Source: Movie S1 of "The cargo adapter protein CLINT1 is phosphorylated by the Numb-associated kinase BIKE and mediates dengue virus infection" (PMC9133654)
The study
The authors look for proteins that bind the human kinase BIKE, and test what one of them, CLINT1, a cargo adapter known from traffic between the trans-Golgi network and endosomes, does in dengue virus infection of cultured human liver-derived Huh7 cells.

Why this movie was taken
It belongs to the live-cell imaging of virus particles. Huh7 cells were cotransfected with RNA of a dengue virus 2 whose capsid carries a tetracysteine tag (TC-capsid), stained with the dye FlAsH (green), and with a plasmid for CLINT1-mCherry (red); overlap of the two looks yellow to orange. Cells were imaged on a confocal microscope 72 h after transfection. Full recordings were 58 frames over 3 min, about 3 s apart; this file is a very small crop of 7 frames, a single panel, with no printed clock or scale bar, so its exact interval and scale are not certain.

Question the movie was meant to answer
Where are the capsid and CLINT1 signals relative to each other, and how does each behave over time?

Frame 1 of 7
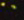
The system is a Huh7 cell making dengue virus 72 h after receiving viral RNA. In such cells, capsid packages new genomes at the ER, the immature particle buds into the ER lumen, and vesicles carry it through the Golgi and trans-Golgi network, where furin cleaves prM, before secretion. CLINT1 works on the cytosolic side: it binds membrane, clathrin, adaptors and SNARE cargo, helping form carriers between the trans-Golgi network and endosomes. A virion inside a vesicle cannot touch CLINT1 directly, so shared signal would mean that CLINT1 sits on the membrane carrying the virus. The movie asks whether capsid and CLINT1 share structures, and whether they stay together as these move.

At the start, two separate puncta stand out from a nearly empty surround, and both have the mixed hue expected where FlAsH-labelled capsid and CLINT1-mCherry overlap. One is compact; its neighbour is about one and a half times as long as wide, so it may be two adjoining structures, a short tubule or a carrier caught moving. It leans slightly more toward capsid, but colour is too coarsely encoded here to map one marker to one end. These are probably virus-containing vesicles bearing CLINT1, but blur hides their true size, and chance proximity, free capsid or newly re-entered virus remain possible. One frame cannot show movement; joint travel would be stronger evidence.

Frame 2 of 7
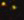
Both carriers keep capsid and CLINT1 together over this interval while hardly travelling. Each punctum shifts by less than a fifth of its own width, the two in different directions, so drift of the whole cell does not easily explain it. Steps this small fit vesicles jostling in crowded cytoplasm, tethered to a membrane or paused between motor-driven runs; one interval cannot separate these.

The elongated structure has drawn into a rounder spot, with both markers following the same outline. That weakly favours a single carrier that turned or had been caught moving, although two adjoining structures could have shifted closer together.

The balance in both puncta leans further toward CLINT1-mCherry by about a fifth. More CLINT1 could be joining the membrane, since adaptors of this kind cycle between membrane and cytosol, but a simultaneous change in two separate structures is easier to explain by a small focus change or coarse colour compression, so I would not call it recruitment.

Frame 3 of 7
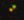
One carrier has probably made a directed run with its capsid and CLINT1 still together. The compact punctum is gone from its old place, and one with the same CLINT1-leaning mixed signal now lies more than two of its own widths away, beside its neighbour. The neighbour barely moved, which rules out drift of the whole cell. A jump this long after near-stillness fits a paused vesicle being picked up by a motor, probably on a microtubule, though no filament is labelled. If this is the same vesicle, CLINT1 stays on the virus-bearing membrane during transport, which chance overlap would not easily explain. With no intermediate position seen, one punctum could instead have left focus as another entered.

The two now sit close but remain distinct, so this is approach, not fusion. The stationary carrier has shifted toward capsid, reversing its earlier lean to CLINT1; this weakens the recruitment idea and may be CLINT1 exchange or colour noise.

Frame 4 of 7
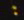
The CLINT1-leaning carrier is probably still travelling with its capsid and CLINT1 together, and it is holding its course. It has moved about one and a half of its own widths, passing its neighbour to lie on another side of it, while the neighbour shifted only slightly. This step runs in almost exactly the same direction as the jump before it. That supports both the inferred identity across that jump and a run along a single track, probably a microtubule, over focus exchange or undirected diffusion, although the path between frames is unseen. Each punctum roughly keeps its own capsid-to-CLINT1 bias, which makes a swap of identities less likely.

The gap between the two has widened by about two fifths, so last interval's closeness looks like a passing encounter, with no sign of fusion or lasting docking. The slower carrier may be tethered or without an engaged motor, so sharing both markers does not fix how a carrier moves.

The slower carrier has lengthened again, along roughly the axis it had in the first frame. That fits a short tubular membrane or two structures too close to resolve. Its balance has swung partly back toward CLINT1; this back-and-forth gives no evidence of steady recruitment or loss, and coarse colour compression could produce it.

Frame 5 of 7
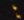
The mobile carrier is still moving with its capsid and CLINT1 together, now away from its neighbour. It advanced by about one of its own widths while the neighbour shifted only slightly in a similar direction, so any common drift explains little of the step. This third successive displacement keeps within about ten degrees of the earlier heading, which fits continued transport along a track such as a microtubule better than loose diffusion. The steps have shortened, which could reflect a slower or interrupted run or motion partly in depth. The mobile carrier has also become longer than wide, roughly along its path; a vesicle drawn out under pull, or smeared by moving during the exposure, would look like this.

The widening gap supports the reading that the two carriers met only in passing, with no cargo merger or lasting dock. The slower carrier has stretched further, leaving a tail about half as bright as its body on the side away from the mobile one. The tail contains both markers in much the same balance as the body, so it may be a tubular or tethered membrane bearing both, or two structures below resolution.

The two carriers now have nearly the same capsid-to-CLINT1 balance, so position is the better guide to identity. Neither has visibly lost one marker, which favours a shared membrane over chance overlap.

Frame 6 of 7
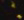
The two carriers have swapped behaviour: the one that had stayed nearly still now moves with its capsid and CLINT1 together, while the former traveller has almost stopped. The newly moving carrier shifted by about three quarters of its own width, away from its neighbour, into the place its tail occupied in the last frame. That tail was probably its leading end, perhaps membrane drawn out by a motor before the body followed, although signal redistributing between two unresolved structures could look similar. A fainter extension now runs on ahead of the body, so the carrier is still drawn out rather than gathered up. My earlier idea that this carrier was firmly tethered or lacked an engaged motor now looks too strong; both carriers seem to alternate between pauses and steps, as vesicles often do in other cells.

The moving carrier dimmed by about a third in both markers together, which fits a move partly out of focus better than selective loss of CLINT1. Both carriers lean more toward capsid, but a simultaneous change in two separate structures suggests colour or exposure variation rather than CLINT1 leaving.

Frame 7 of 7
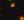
The former traveller has resumed moving with its capsid and CLINT1 together, while its neighbour has settled in place. The resumed step covers most of its own width and takes it to the edge of the crop, on almost the same heading as its first long run. All its steps lie so close to one line that net displacement nearly equals path length, which random turns would rarely produce. With the neighbour nearly still, whole-cell drift is a poor explanation. This fits stop-and-go transport along one track, probably by motors that engage and release, as seen along microtubules for tagged hepatitis C core in related liver cells [PMC3252379].

The settled carrier has rounded up and brightened without clearly moving, supporting the view that its earlier dimming was a focus change, not marker loss. Both carriers swing back toward CLINT1 at once, so colour variation remains likelier than recruitment. The CLINT1-coloured fringe beside the mover is square-edged, as colour compression makes it, so it gives no sign of a CLINT1-rich membrane domain. A faint spot has appeared beyond the settled carrier, on the side where its extension lay in the last frame; it could be a separate punctum or a piece of the same membrane, and is too brief to interpret.

Across the movie, both carriers keep both markers while moving independently, which favours shared membranes over chance overlap. It does not show direct binding, the cargo's maturity or its destination.

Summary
In an infected cell, dengue capsid packages genomes at the ER, and the enveloped particles then leave through the Golgi and trans-Golgi network. CLINT1 works on the cytosolic face of carriers between that network and endosomes, so the two can share a vesicle without touching. Here two puncta carry both capsid and CLINT1 throughout, over about 18 s if frames are 3 s apart. They hardly move between frames 1 and 2 (0 to 3 s). One then jumps beside its neighbour (frame 3, about 6 s), passes it (frame 4, 9 s), moves away in shorter steps (frame 5, 12 s), nearly stops (frame 6, 15 s) and resumes (frame 7, 18 s). If it is a single carrier, it travels about six of its own widths, and its net displacement is about 99% of its path length. Random turns would rarely give so straight a path, so motor transport along one track is the better reading. The neighbour mostly stays put, changing shape and stepping once (frame 6).

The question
The capsid and CLINT1 signals lie on the same puncta, and they move together. The movie answers this partly. Both markers are present in each punctum in every frame, and the displacements in frames 3 to 5 and 7 show them travelling together while the neighbour moves little, so whole-cell drift and chance overlap are poor explanations. Neither marker visibly leaves. The shifts in balance between them reverse, and in frames 2, 6 and 7 occur in both puncta at once, so they do not show recruitment or loss. Colour is stored more coarsely than brightness in this file, so marker patterns within one punctum cannot be read, and no singly labelled cell is shown to exclude bleed-through between the dyes. The large jump into frame 3 rests on inferred identity, which the matching heading of the next step supports. Two puncta cannot show how common co-transport is, and blur-limited overlap does not show binding, virion maturity or direction of traffic.

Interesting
First, the two carriers behave differently despite sharing both markers: one makes a long, nearly straight excursion with a pause while the other mostly stays put. Tetracysteine-tagged hepatitis C core in Huh7.5 cells also moves in stops and starts along microtubules and becomes mostly static or randomly moving in nocodazole [PMC3252379]. The two carriers here could differ in motor engagement, tethering or stage of traffic. I am moderately sure of the difference, not its cause. Labelled microtubules, nocodazole, and markers for the trans-Golgi network and endosomes, tracked at faster frame rates, would test this.

Second, the slower carrier is elongated in frame 1, rounder in frames 2 and 3, longer again in frames 4 to 6 and round in frame 7, and its body moves toward its tail in frame 6. This could be a membrane tubule drawn out by a motor, two unresolved vesicles, or an elongated adaptor-coated domain: in COS7 cells some epsinR (CLINT1) structures near the Golgi are over 250 nm long [PMC6733968]. The mobile carrier also lengthens, roughly along its path, most in frame 5, which could be pulling or motion during exposure. Confidence is low; super-resolution imaging or correlative electron microscopy could decide.

Third, the carriers pass closely in frames 3 and 4 and separate without visible merger. They may lack fusion competence, or lie at different depths. Confidence in non-merger is moderate, in its meaning low. Fast volumetric imaging of many encounters, with differently labelled cargo, would test it.

